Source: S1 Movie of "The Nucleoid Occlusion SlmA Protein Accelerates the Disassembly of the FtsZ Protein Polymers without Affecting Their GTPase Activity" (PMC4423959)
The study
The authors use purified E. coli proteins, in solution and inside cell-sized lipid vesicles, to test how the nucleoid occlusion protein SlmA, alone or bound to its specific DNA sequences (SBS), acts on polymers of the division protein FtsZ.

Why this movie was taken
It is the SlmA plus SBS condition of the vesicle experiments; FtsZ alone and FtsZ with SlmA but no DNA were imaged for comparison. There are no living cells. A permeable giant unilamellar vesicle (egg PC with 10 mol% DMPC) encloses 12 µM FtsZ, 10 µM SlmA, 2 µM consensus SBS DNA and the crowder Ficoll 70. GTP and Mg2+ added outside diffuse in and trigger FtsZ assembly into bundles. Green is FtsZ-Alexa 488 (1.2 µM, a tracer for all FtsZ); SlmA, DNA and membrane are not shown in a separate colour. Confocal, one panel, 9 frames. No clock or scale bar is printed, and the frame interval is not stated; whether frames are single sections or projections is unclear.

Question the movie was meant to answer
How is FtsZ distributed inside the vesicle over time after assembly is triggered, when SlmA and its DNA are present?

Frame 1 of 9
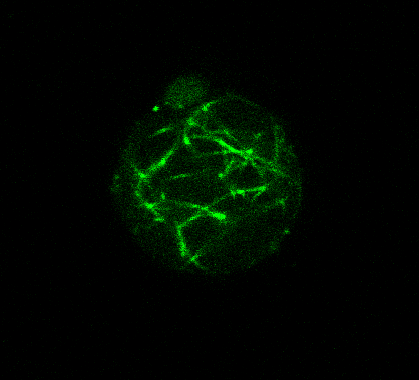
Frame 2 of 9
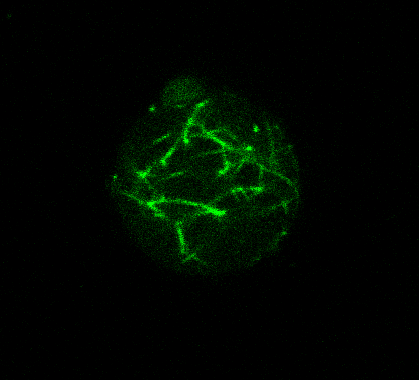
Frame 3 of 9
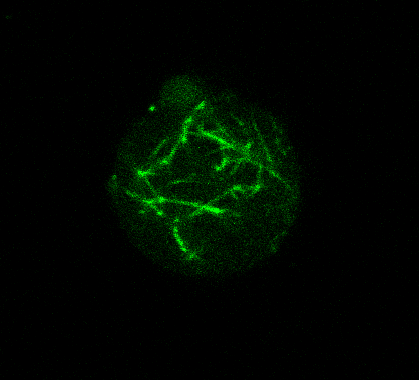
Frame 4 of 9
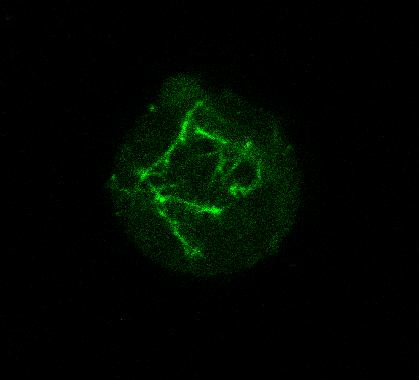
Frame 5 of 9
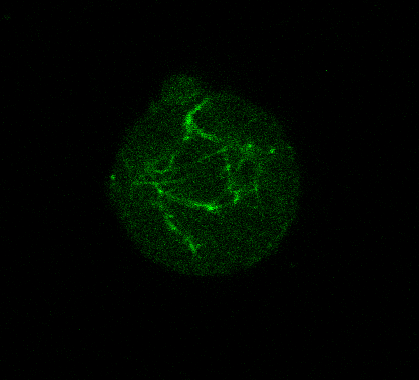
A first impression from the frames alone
The bundle-free side compartment follows a different course from the lumen's free FtsZ, as if sealed from it. Seen: in frame 1 the compartment is brighter than the spaces between bundles and never shows a bundle. As the network dissolves, diffuse signal in the lumen rises while the compartment dims, and by frames 7–8 the two nearly match. Inference: with an open neck, unassembled FtsZ should equalise, so the compartment should have started at the lower interstitial level and risen with it. The opposite course suggests a separate enclosure with a similar total FtsZ load, or polymers too small to resolve. It would then serve as an internal bleaching control and an example of the same mix failing to bundle. Lack of GTP entry, different SlmA or SBS encapsulation, or confinement could explain the failure. That bundling depends on compartment size is a guess.

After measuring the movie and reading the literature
Small side vesicle barely mixes with its neighbour
In the one movie available, a small bubble attached to an artificial cell kept roughly its own amount of a bacterial division protein, showing no strong filaments in the imaged plane and mixing slowly or not at all with the main interior while the filaments there dissolved.

What cannot be tested comes first. There is one side compartment, one vesicle and one movie, with no membrane dye, bleaching recovery, labelled partners or z-stack. A neck or septum was not seen, and the cause of missing bundles is untested.

The observation is real. In frame 1 the small body on the vesicle's upper edge is 2.9 times brighter than the bundle-free lumen (48.7 versus 16.9); by frame 8 they match (34.9 versus 34.8), since the lumen doubles while the body loses 28%. Lumen at the same distance from bundles reads 17, so glow from bundles is not the cause. Stacking of two vesicles in depth is unlikely, as brightness does not add where they overlap.

The opposite courses are mostly ordinary. The main vesicle's total falls 17%, as bleaching would produce; FtsZ released from bundles fills the lumen. Compared with the main vesicle's mean including bundles, the body stays within 1.02-1.18: a similar load, bundled on one side and not visibly so on the other.

Exchange is slow or absent in this one case. It is at most about 0.13 of the difference per frame across seven regions, and at most 0.12 even with no bleaching; simulated faster exchange was recovered correctly. Against complete sealing, the body dims more than the main vesicle, and at the main vesicle's bleaching rate a leak of 0.04 per frame fits better than none. Figure 6D suggests about one minute per frame; an open neck should equalise within seconds, by estimate. A separate vesicle or nearly closed bud is the best reading.

The claim of no bundles is weaker than first stated. Against a like-for-like null, six of eight frames are plain, but frames 2 and 7 exceed it in some settings. Strong bundles would be detected, faint ones often not. Figure 6E, which combines all sections, shows bright clumps near the expected position if it is the same vesicle. Different SlmA, SBS or crowder content, poor nucleotide entry, earlier disassembly, hidden planes and size all remain possible.

The paper shows the body in Figure 6D but does not discuss it in the passages read. The nearest paper opened reports widely varying contents in emulsion-made vesicles and attached satellites. What is left as new is one polymer-containing example with an exchange limit. It is a minor, ordinary case of vesicle heterogeneity, useful at most as an approximate bleaching reference for this movie.

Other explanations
1. Open neck with rapid exchange: against, exchange of 0.2 per frame is excluded by the fits. About 5%.
2. Slow leak through a narrow neck: NOT excluded, and mildly favoured if the main-vesicle loss is the true bleaching rate; focus drift or slightly faster local loss would look the same. About 30%.
3. Glow from neighbouring bundles: distance-matched lumen is 17, not 49. It may add a little and could explain part of the extra dimming. Under 3% as the whole cause.
4. A vesicle above or below adding signal: no additive overlap in frame 8. About 5%; the main outline there is extrapolated.
5. FtsZ-SlmA-SBS condensate: reported ones sit mostly at the lipid interface inside droplets; this body protrudes and has the ordinary total load. About 3%.
6. Hidden or weak bundles: frames 2 and 7 exceed the texture null in some settings, and Fig 6E, all sections at 8 min, has bright clumps near the compartment's expected position if it is the same vesicle (not stated; my visual match). Open.
7. A biological opposite course: not needed; mostly bleaching on one side and release from bundles on the other.

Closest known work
Nearest: PMC10127275 (passages opened): emulsion-transfer GUVs vary in protein encapsulation from 2.4 to 41% per vesicle, and a non-fluorescent GUV is shown semifused to fluorescent satellite GUVs. Same: attached satellites holding separate contents. Differs: streptavidin, no polymer, no time course. Left as new: only one example with a polymer, where total load is similar but the visible assembly state differs, plus an exchange limit.
PMC7680900 (passages opened): actin-fascin bundle form depends on GUV size; some GUVs showed no bundling and were not counted. Differs: actin; small GUVs of 7-16 µm did bundle.
PMC9974302 (passages opened): FtsZ-SlmA-SBS condensates and polymers in lipid droplets; no satellites reported in those passages.
PMC7527988 (passages opened): FtsA-FtsZ buds tethered by FtsZ-coated necks; needs FtsA; no lumen exchange measurement in those passages.
PMC7468209 (passages opened): SlmA binds lipid in droplets and GUVs; no FtsZ time course in vesicles.
Source reference 42 (GUV method) was not found and not read.

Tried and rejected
Rejected: fast exchange, bundle glow as whole cause, additive axial overlap. Corrected: my first texture null was not detrended as the compartment was; replaced by a check, which weakens the bundle-free claim (frames 2 and 7). Narrowed: 'sealed' to 'slow or no exchange', because the extra dimming fits a slow leak; 'bleaching control' to approximate only. Circle fit to the cap was too large and unused for intensities. Left-shoulder contour changes are a few pixels, so no fusion or opening is claimed. A second bump at the left edge (20 to 40, then 35) rises with the lumen but its disc includes edge spots and lumen; not interpreted.

